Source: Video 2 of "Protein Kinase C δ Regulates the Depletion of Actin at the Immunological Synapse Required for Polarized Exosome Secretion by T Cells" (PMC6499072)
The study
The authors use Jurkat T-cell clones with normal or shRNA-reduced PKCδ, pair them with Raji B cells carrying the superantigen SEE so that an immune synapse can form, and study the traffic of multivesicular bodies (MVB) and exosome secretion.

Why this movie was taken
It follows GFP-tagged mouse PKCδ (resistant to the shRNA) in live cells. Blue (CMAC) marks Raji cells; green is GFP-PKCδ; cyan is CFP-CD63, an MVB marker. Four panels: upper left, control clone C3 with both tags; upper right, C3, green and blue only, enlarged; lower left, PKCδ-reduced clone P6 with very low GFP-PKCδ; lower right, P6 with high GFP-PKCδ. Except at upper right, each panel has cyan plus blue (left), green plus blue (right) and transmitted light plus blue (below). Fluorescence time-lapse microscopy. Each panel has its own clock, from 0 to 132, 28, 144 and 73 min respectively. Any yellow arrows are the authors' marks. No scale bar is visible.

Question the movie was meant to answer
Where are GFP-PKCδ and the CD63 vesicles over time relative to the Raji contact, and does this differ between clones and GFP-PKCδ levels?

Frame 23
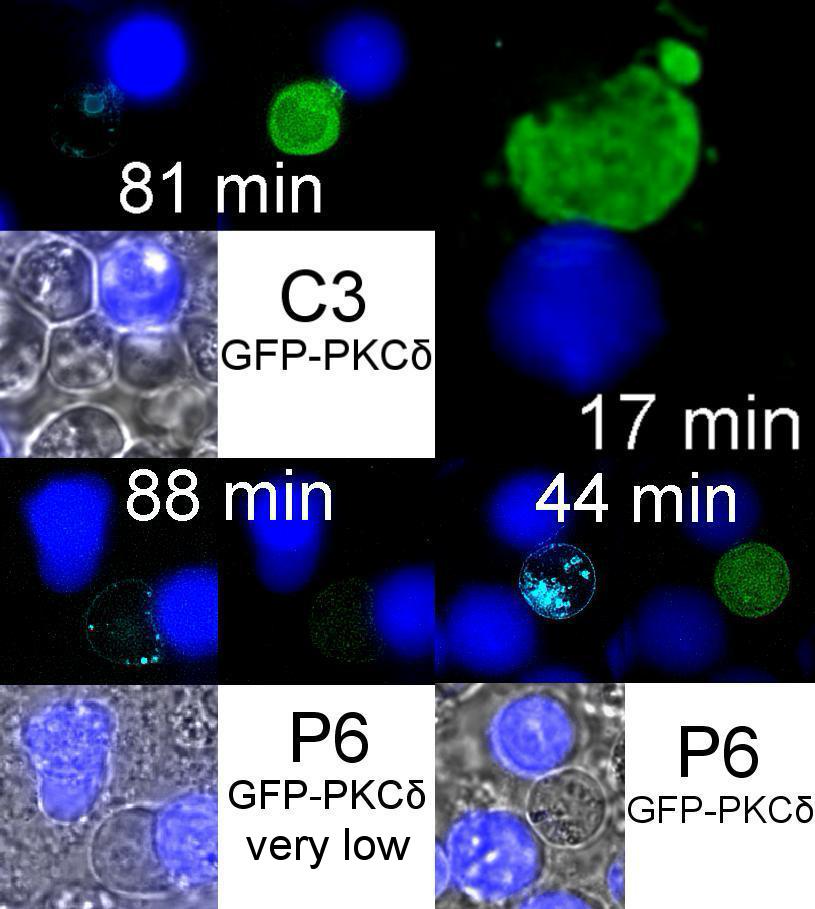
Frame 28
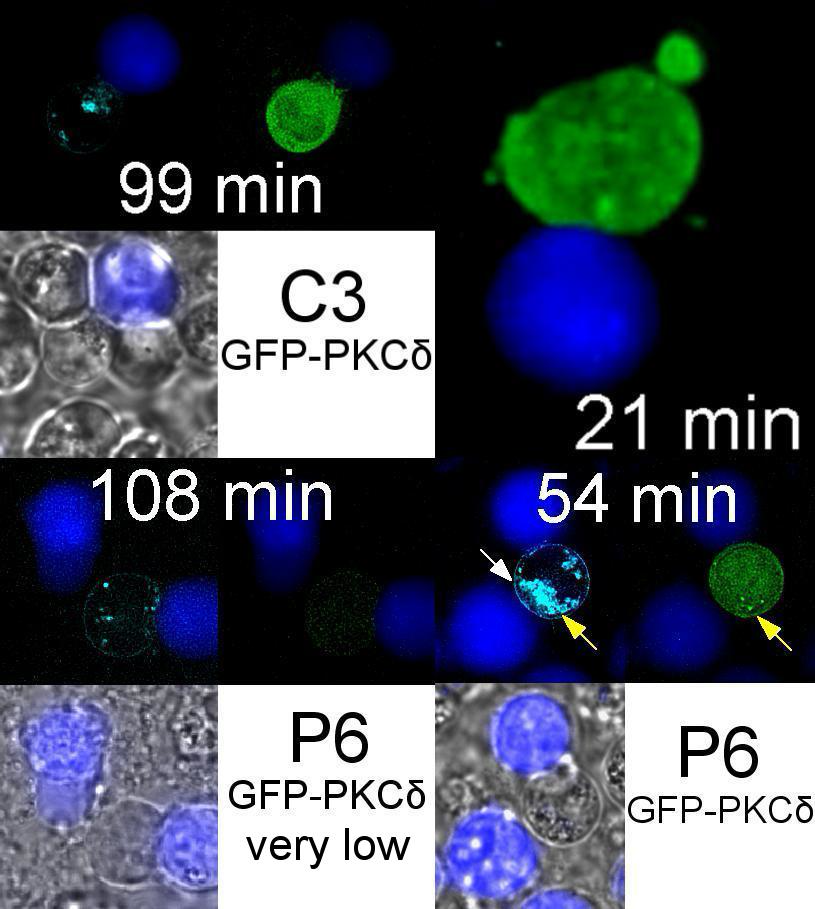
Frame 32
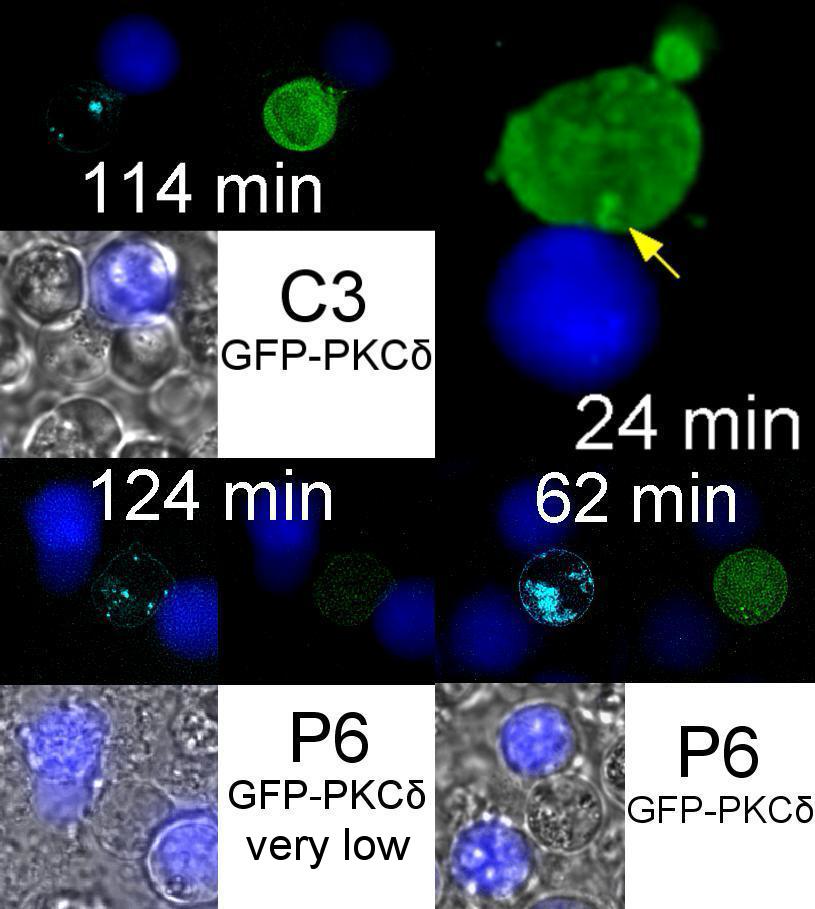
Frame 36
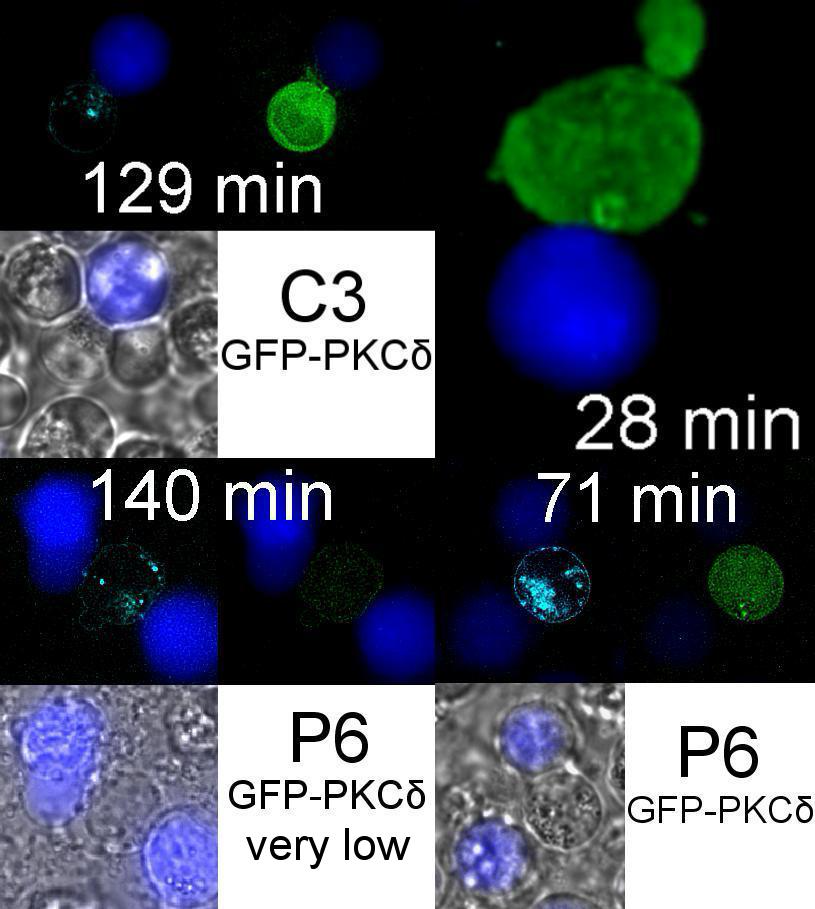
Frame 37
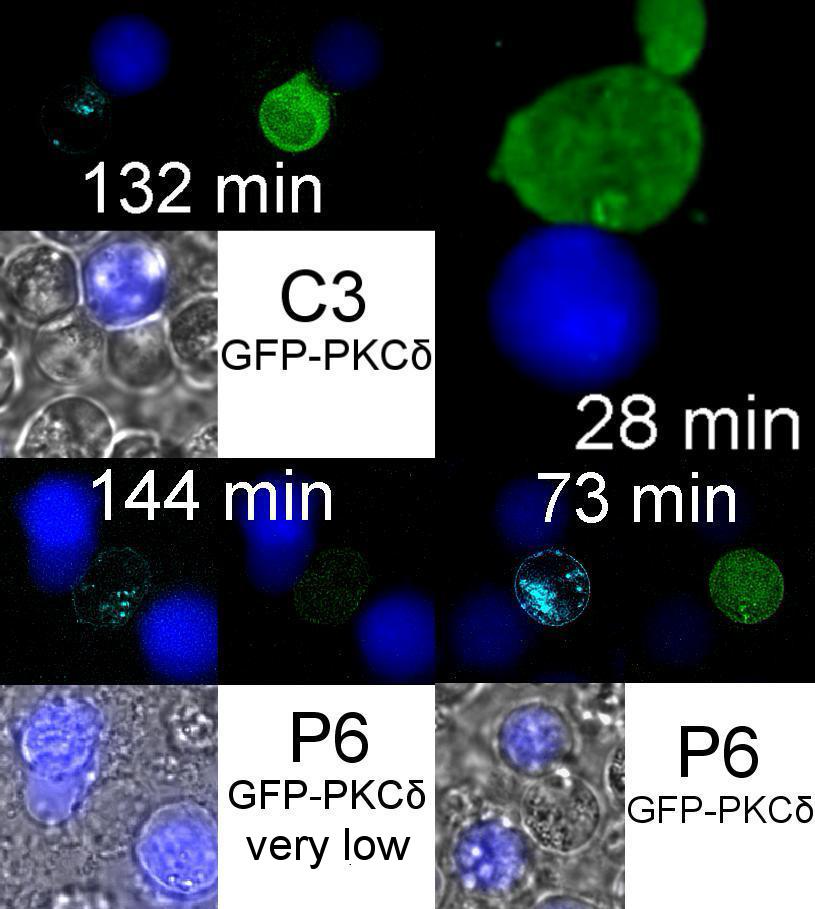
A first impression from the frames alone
A GFP-PKCδ spot opens into a lasting ring beneath the synapse, without a synaptic band. Frames: a single spot stands out from about 18 min, becomes a partial ring at 22 min and a clear ring at 23 min, and keeps a bright rim and dim centre to 28 min. The rest of the interface is not enriched. The authors' arrows mark the site but the background does not explain a ring. Known: PKCδ binds diacylglycerol through its C1 domains and can do so on internal membranes. Inference: PKCδ may coat one vesicle, MVB or endocytic compartment arriving at or forming from the synapse, so the enzyme could act on the organelle as well as the plasma membrane. A membrane invagination, a small actin-poor pocket or a macropinosome are alternatives, and refocusing could have turned a rim into a ring.

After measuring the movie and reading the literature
Kinase ring beneath an immune synapse, already reported
In one T cell a bright patch of the enzyme PKCδ becomes a small C-shaped ring just under the contact with its partner cell, and the source paper already shows and names this ring.

A T cell that meets its target reorganises its membranes around the contact, and PKCδ is a kinase that binds diacylglycerol in membranes. The first reader saw GFP-PKCδ gather into a spot and then a ring under the contact, with the contact itself unlabelled.

First the limits. This is one ring in one cell. That cell has no CD63, membrane, fluid or lipid marker, no z-stack and no free-GFP control, so the compartment and the cause are untested.

What is seen largely matches the description. The spot rises from background at frame 24 to about 1.8-1.96 times the cell median by frames 30-37 while the cell bleaches. It is a C at frame 27, a spot at 28, a ring at 29-30, a knot at 31-32 and a lasting C-shaped ring from 33. The left rim is 1.83-1.91 times cell level, the right 1.24, and the centre is at cytoplasm level; the contact shell is not enriched. It spans roughly 1.5 µm by the Fig. 5A scale bar.

Several measurements speak against a strong reading. A ring detector picks this site in all of frames 33-37 only with a deep edge margin; with a shallower one it wins in three of five, and earlier frames score higher elsewhere. The cell's footprint grows by over a third just as the spot appears, so focus or movement may set its timing. None of three cells in two other GFP-PKCδ movies shows a ring by eye, though the detector is too weak to make that firm.

The likeliest reading is PKCδ on an internal membrane, at about even odds. One ring made by a different diacylglycerol-binding domain in Video 7 is in its favour. In the P6 cell, GFP spots lie in CD63-rich areas more than the average rotation in 11 of 11 frames, but beat the best rotation in only four. A surface pocket, bleb or macropinosome remains open: the PKCδ C1 domain marks macropinocytic cups, and Suppl. Fig. 4 shows GFP-PKCδ outlining blebs.

The source paper reports the finding outright. It names 'a ring-shaped area nearby the MVB and proximal to the IS', cites this panel, prints it as Fig. 5A and states that PKCδ was not recruited to the synaptic membrane. It proposes endomembrane diacylglycerol as the cause. Only the ring's unsteady course, uneven rim and rough size are added here. The result is real in this cell but already reported.

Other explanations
1. Surface-membrane pocket, small bleb seen end-on, or fresh macropinosome, about 25%. For: within about 10 px of the lower edge and C-shaped; the PKCδ C1 domain marks closing macropinocytic cups in macrophages; Suppl. Fig. 4 shows GFP-PKCδ-outlined round blebs and membrane folds after PMA; this cell grows a large bleb from about frame 18. Against: the rest of this cell's surface is not enriched, the gap faces sideways, and it lasts 4-5 min. Untested: no fluid or membrane dye.
2. Focus or deconvolution artefact, about 20%. For: Huygens-deconvolved widefield, footprint jump in 20-26, ring/knot alternation in 28-33, other ring-like sites in the same cell. Against: footprint 25,956-27,167 px in 26-37 while the shape changes; spot about 6 px off the later ring centre; lopsided rim. Untested: no raw data or z-stack.
3. Cytoplasm around an unlabelled vacuole, about 5%. Against: rim well above cytoplasm, lumen not darker than it; the Video 7 vacuole is truly dark.
Early cell stress or death is a possible setting.

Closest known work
PMC6499072 (opened) is the nearest: same cell, same ring, same missing band, same endomembrane-DAG reading. Left as new: only the reversals, the lopsided rim and the rough size, in one cell.
PMC4310286 (opened): PKCδ C1 domain on closing macropinocytic cups in macrophages; different cell, isolated domain, no synapse.
PMC7177964 and PMC7890359 (opened): reviews of PKCδ in MVB/centrosome polarisation; no PKCδ ring in the passages read.
PMC11527432 (abstract only): FMNL1β follow-up; no PKCδ ring in the abstract.
PMC4546685 (abstract opening only): lytic granules at CTL synapses; not a PKCδ study.

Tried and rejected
Scaled ring detector on Videos 3, 6 and 7: too weak to use, since it failed to rank the visible Video 7 ring first. First P6 GFP/CD63 overlap, 0.89-0.95 in frames 28-30, rejected: the authors' arrows were included and the panel registration shifted between frames; with arrows masked and a fixed shift it fell to 0.46-0.70. Blue-channel steps (frames 3, 9, 15, 21, 28) as a focus clock: they do not date the ring, though frame 28 comes just before it reopens. Free GFP: no movie of it among those opened.

